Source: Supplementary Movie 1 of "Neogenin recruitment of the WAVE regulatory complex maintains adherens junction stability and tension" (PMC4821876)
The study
The authors use siRNA to deplete Neogenin, a receptor best known from axon guidance, in confluent monolayers of the human colonic epithelial line Caco-2, and examine the adherens junctions between cells, the actin associated with them and their tension.

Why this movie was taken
It is the control for a live-imaging comparison with Neogenin-depleted cells. Cells were cotransfected with a non-targeting control siRNA (Cont-siRNA) and membrane-bound GFP (mGFP, green), which marks the plasma membrane; there is no separate junction or actin marker. Single panel, live confocal imaging at the level of the apical junction. The printed clock runs from 0 s to 120 s. The caption says 6 frame/s, which does not fit a file of 17 frames (about 11 distinct) covering 120 s, so the true frame interval is unsure. No scale bar is visible in the frames shown. The identification rests on the supplied caption, the file order and the 0-120 s clock; the frames carry no treatment label.

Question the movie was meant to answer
How does the membrane at the contact between neighbouring control cells behave over two minutes?

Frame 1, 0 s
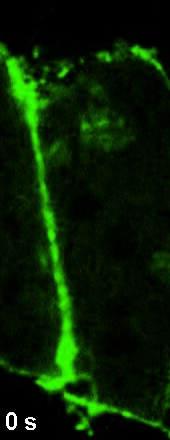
Two Caco-2 cells hold each other along a shared lateral contact, which mGFP reports as membrane. At the apical junction of such epithelia, E-cadherin clusters on the two surfaces bind each other and couple through catenins to actin bundles. Myosin II pulls on that actin, and branched actin assembly pushes the membranes together, so a healthy contact is normally taut and quiet. The study asks whether Neogenin is needed for that support. These control cells should retain it, and the movie will show how much a normal contact moves over two minutes.

At the start the contact runs nearly straight between its two vertices, with no gap between the cells along its length. That fits a junction under tension, though shape alone cannot measure force and neither cadherin nor actin is labelled. The contact outshines most of the outer borders, probably because both apposed membranes carry mGFP there, while the dark flanking cells are likely untransfected neighbours in the monolayer. Membrane is less orderly at the vertices: the contact broadens at both ends, with small projections or vesicles, and at one end a thin membrane encloses an unlabelled pocket, perhaps a fold or a neighbour's protrusion. Faint patches inside the cells are probably mGFP in endosomes or Golgi.

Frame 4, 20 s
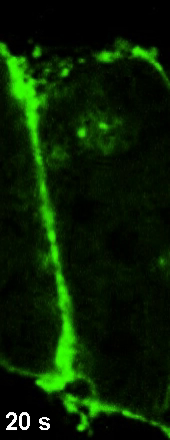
The two cells keep their contact in place while membrane moves on either side of it. Over these 20 s the contact holds the same nearly straight course between the same vertices, without bowing or parting. That is what adhesion backed by a steady actomyosin cortex would produce, although a quiet contact could also mean balanced forces at low tension.

The membrane away from the contact is less settled. In the cell interior, the diffuse mGFP patch now shows two compact puncta, which favours endosomes or other carriers over a static Golgi stack, though small organelles drifting into the optical section would look the same. Near one vertex, an elongated membrane structure has become rounder and the small projections beside it have rearranged, probably through local actin-driven ruffling or vesicle movement. At the other vertex, the thin membrane still encloses its pocket while the membrane just beyond it has become more irregular. So far, remodelling is confined to the vertices and cytoplasm.

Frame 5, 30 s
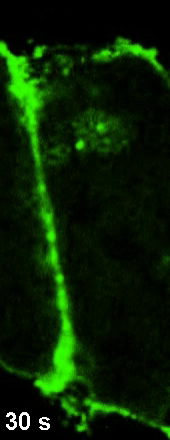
The two cells still hold their contact on the same course between the same vertices, so whatever anchors it withstands ten more seconds of membrane activity at its ends. The mGFP along the middle looks slightly more beaded, perhaps from small folds or local differences in how the apposed membranes lie in the section, but without a cadherin label these beads cannot be called adhesion clusters.

Remodelling continues at the vertices. At one, a small nub begins to swell from the contact's flank facing away from the puncta, while the fringe on the other side only changes shape; local actin assembly could push out such a nub. At the other, the thin membrane around the pocket dims but still arches over it, and the border beside it now looks broken into small loops and spots; a ruffle tilting out of the section could explain this without a real break.

The two cytoplasmic puncta persist, and the one nearer the contact shifts several times farther than the other. Such unequal movement favours separate carriers, probably endosomes, over drift of the whole cell.

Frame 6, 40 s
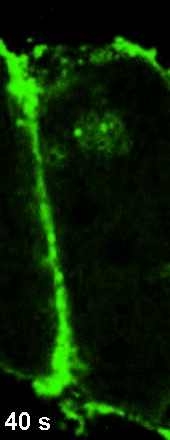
The two cells keep their contact on the same nearly straight course while its flank near one vertex throws out new membrane. Beside the pocket, two short projections now reach from the broadened contact over or into the cell with the puncta, where there was only faint haze ten seconds earlier. Local actin polymerisation could push out such fingers this quickly, but a ruffle tilting into the optical section would look similar. mGFP cannot show which cell owns them. In MDCK monolayers, junctions carry lamellipodia-like folds whose movement depends on Arp2/3 and WAVE-2 [PMC10173786], so an active flank is compatible with a healthy contact.

The thin membrane arching over the pocket has now largely faded, by collapse or by leaving focus. Below the opposite vertex, the nub on the other side of the contact has grown into a distinct spur, and the nearby outer border becomes more punctate. One cytoplasmic punctum moves clearly, back the way it came, while its partner barely shifts, again favouring independent carriers. The slender middle of the contact stays intact, without bowing or opening.

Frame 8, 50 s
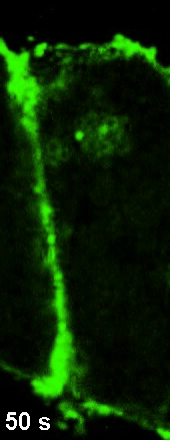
The two cells keep their contact along its established course while the membrane extensions beside it prove short-lived. The spur below the upper vertex is no longer separate: the contact is thicker at its former base, as if the spur folded back or was absorbed, though tilting out of focus would look alike. At the opposite vertex, the two fingers beside the pocket have largely faded, leaving haze and a thin strand. Turnover within about ten seconds fits actin-driven protrusion and retraction, but actin itself is unlabelled. The contact's lower end has leaned slightly away from the cell with the puncta since 20 s, by less than half its own width.

The outer border of that cell, a scatter of spots at 40 s, now shows bright beads lined up along a faint thread. The membrane there is either gathering into one edge or coming into the section, so the earlier spots need not have been real breaks. Both puncta shift the same way, one farther, so some shared cytoplasmic or cell drift now weakens the case for fully independent carriers. The contact's middle remains beaded but unparted, and its upper part is dimmer.

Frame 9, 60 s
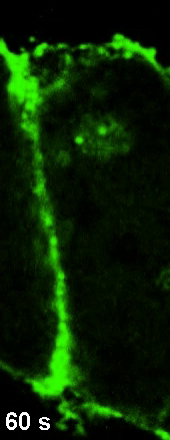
The cell with the puncta gathers membrane into a strand at the upper vertex, while the contact keeps its course. At 50 s this was a bent, hazy band; it is now a straighter, better-defined process running obliquely from the broadened contact into or over that cell. Local actin assembly might be extending or straightening a fold, but a ruffle tilting into the section would sharpen in the same way, and mGFP does not show which cell owns it. Just below, the contact's edge has become more lobed, with the first small dim spots between the lobes, and a stretch of its upper middle has dimmed. Membrane is therefore being rearranged along this half of the contact without the junction parting.

At the lower vertex, the thin strand left beside the pocket has largely faded, and the loops outside it have changed shape. The upper outer border is still a row of beads on a faint thread, much as at 50 s, so its alignment into one edge has persisted. One punctum moves away from that border while its partner barely shifts, so drift alone cannot explain their motion, and separate carriers regain support.

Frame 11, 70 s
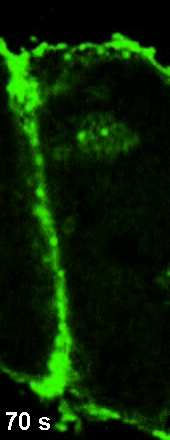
The cell with the puncta loses the membrane strand it had at the upper vertex, while the two cells hold their contact on much the same course. Within ten seconds the oblique process has faded to diffuse haze near its former position. Disassembly of the actin supporting a fold could do this, but fading in place without visible shortening fits a ruffle leaving the section at least as well.

Just below, the broadened contact has a ragged edge, and its mGFP divides around small dark gaps, deeper than the dim spots of ten seconds ago. The two membranes may be locally folded or slightly separated here; because the contact continues on either side, this is not evidence of junction failure. The slender middle remains beaded and unbroken, but a small sideways step begins below one bright bead.

The beads of the upper outer border have joined into a continuous edge. With the gain since 40 s, this looks like a progressive settling of that border, by membrane gathering or by its entry into the section. The loops beyond the lower vertex have become more compact. The two puncta make small shifts in opposite directions, which whole-cell drift cannot produce, and one looks less round, probably a carrier changing focus or shape.

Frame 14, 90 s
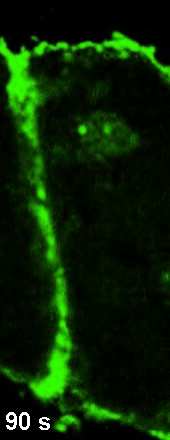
The two cells keep their contact closed between the same vertices, but membrane within its upper middle has rearranged strongly. Over these 20 s the fine beads there give way to longer, smoother segments, and the sideways step that began at 70 s has sharpened into an offset with a narrow dim notch; a second notch lies farther down. The apposed membranes have probably folded or tilted differently through the section. The contact is now a little wavier and broader in its upper half, yet its displacement stays within about one contact width. The cells do not draw apart at the notches, so these need not be breaks in adhesion.

Below the upper vertex, the small dark gaps have changed shape and partly filled, supporting transient folding over progressive separation. The haze left by the strand has nearly gone, and the upper outer border, now brighter, remains continuous. At the lower vertex, the membrane linking the outer loops to the contact has faded, leaving a small isolated arc.

Both puncta shift toward the upper border by unequal amounts; one sharpens while the other dims, as carriers changing depth would.

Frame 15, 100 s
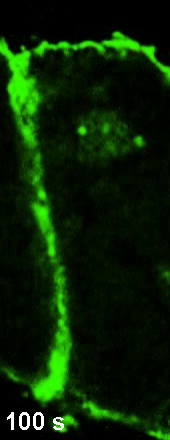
The two cells keep their contact closed, and its upper middle becomes somewhat more continuous: membrane bridges one side of the notch seen at 90 s, leaving a small dark hole, while the notch farther down and the sideways step remain. Partial recovery within ten seconds fits apposed membranes folding or tilting through the section, and makes a lasting break in adhesion less likely.

Below the upper vertex, the broadened contact again shows distinct dark gaps, deeper than before and strung along its length between two membrane strands. The partial filling at 90 s was therefore not a lasting closure. Membrane here probably keeps refolding, or separates slightly in small pockets, while both strands rejoin below.

In the cell interior, a third punctum appears at the far edge of the diffuse mGFP patch while the two earlier ones remain in place, the inner one still dim. It is therefore an additional carrier, probably an endosome entering the section; assembly on the spot is possible but cannot be distinguished.

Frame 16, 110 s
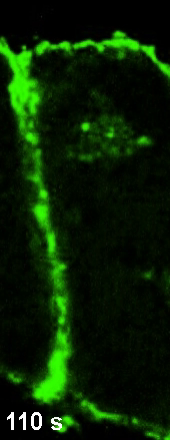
The two cells keep their contact closed between the same vertices, but the site of strongest rearrangement moves. In the upper middle the hole left by the notch fills, joining the bead above to a thick segment below. Farther down, the stretch approaching the lower vertex, until now the most even part of the contact, breaks into patches with dim stretches between them. In the upper third, mGFP gathers into beads on a thinner line. One region recovering while another fragments fits apposed membranes that fold and tilt locally over a stable adhesive scaffold, although cadherin is unlabelled and a slow change of focal level could contribute. Below the upper vertex, the two strands are now more fragmented, with a compact bead where they rejoin, so small pockets or folds there are still being reshaped.

In the cell interior, the inner punctum sharpens again, supporting a change in depth rather than loss. The punctum nearest the contact shifts slightly toward the upper border, while the far one is drawn out sideways, probably a tubulating or moving endosome. A short string of membrane also appears along the patch's lower edge, perhaps more endosomal or Golgi membrane entering the section.

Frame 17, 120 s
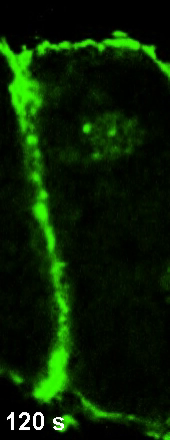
The two cells end the two minutes with their contact closed and within about one contact width of its original course, although its membrane is still being reshaped. In the upper third, mGFP gathers into a row of rounder beads with dim links, while the patchy lower stretch partly evens out, so folding or tilting varies locally along one contact. Below the upper vertex, the small dark gaps persist in changed form. At the lower vertex, the outer border of the cell with the puncta sharpens into a line that points toward the contact, again suggesting that its earlier gaps were not lasting breaks.

In the cell interior, the far punctum is gone after being seen at only two time points, and the string along the patch's lower edge is reduced to one spot. Both were probably carriers crossing the section, though fusion or collapse is possible. The two older puncta persist.

This control contact is thus stable in position but not static in membrane: it ends slightly wavier, and broader in its upper part, than it began. The outer borders above and below it have also moved slightly apart, together about 3-4% of the contact's length, so some of the change may come from slow focal drift or slight cell spreading. Adhesion and balanced cortical tension probably hold the contact, but mGFP measures neither, and Neogenin's role requires comparison with depleted cells.

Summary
Two Caco-2 cells keep one lateral contact closed, within about one contact width of its starting course, from 0 to 120 s while its membrane keeps changing. In epithelia, coupling of actomyosin to E-cadherin makes such junctions contractile [PMC5629210]; that probably holds this contact, though mGFP reports only membrane.

At 0 s the contact is smooth and nearly straight. From 30 s it grows beaded and from 50-60 s its upper middle dims; a sideways step begins at 70 s and sharpens into a notch at 90 s, which partly fills by 100 s and closes by 110 s. The lower stretch then turns patchy at 110 s. Below the upper vertex, dim spots at 60 s become dark gaps at 70 s that persist to the end without spreading into a separation. Projections and a strand come and go within about 10 s near the vertices (40-70 s), which fits actin-driven ruffling or membrane tilting through the section. One outer border changes from scattered patches to a continuous edge by 70 s and stays so. Two puncta, probably endosomes, persist in one cell from 20 s, and a third is clear only at 100-110 s. The images labelled 10 and 80 s repeat those at 0 and 70 s, so they add no time points.

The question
The control contact is stable in position but not in fine structure: the cells do not part, and the contact becomes only slightly wavier, while its membrane beads, broadens and opens small gaps near one vertex. The 0, 60 and 120 s frames show the maintained course; 70, 90 and 110 s show the notch forming and closing. Little displacement is expected in this time: in MCF7 monolayers, junctions translate at about 1 nm/s [PMC3142163], about 0.1 µm in two minutes, although no scale bar allows a direct comparison here. The movie answers its descriptive question for one contact, but only partly for control cells in general. It does not show whether the beads are folds, gaps or focus changes, and it measures neither tension nor adhesion. The companion movie of Neogenin-depleted cells looks different: rounded membrane bulges and doubled membrane occupy roughly a third to over half of the contact's length, against under a tenth along the central part of this one. That fits the junctional blebbing reported after Neogenin loss in Caco-2 cells [PMC6411945], but it compares one contact with one.

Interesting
First, the upper part of the contact changes from slender and smooth at 0 s to beaded, gapped and about one and a half times as broad at 120 s. The cells may be loosening or refolding membrane there, or slow focal drift may expose a different level. I am confident of the change, not the cause; rapid z-stacks with labelled E-cadherin would separate these.

Second, the upper outer border of the cell with the puncta becomes steadily more continuous between 40 and 100 s, while the outer borders above and below the contact move apart by about 3-4% of its length. The cell may be calming its ruffles and spreading slightly, or the section may be drifting to a wider level (high confidence in the change, low in the cause). Imaging F-actin in z-stacks, with and without Arp2/3 inhibition, would test this; in MDCK cells such inhibition suppresses junctional protrusions [PMC10173786].

Third, the two long-lived puncta move unequally within a diffuse membrane patch, and in opposite directions between 60 and 70 s. They could be endosomes near a recycling compartment or Golgi (moderate confidence for carriers, low for identity). Rab5, Rab11 and Golgi markers would identify them, and a surface-labelled E-cadherin pulse would show whether they carry junction protein.

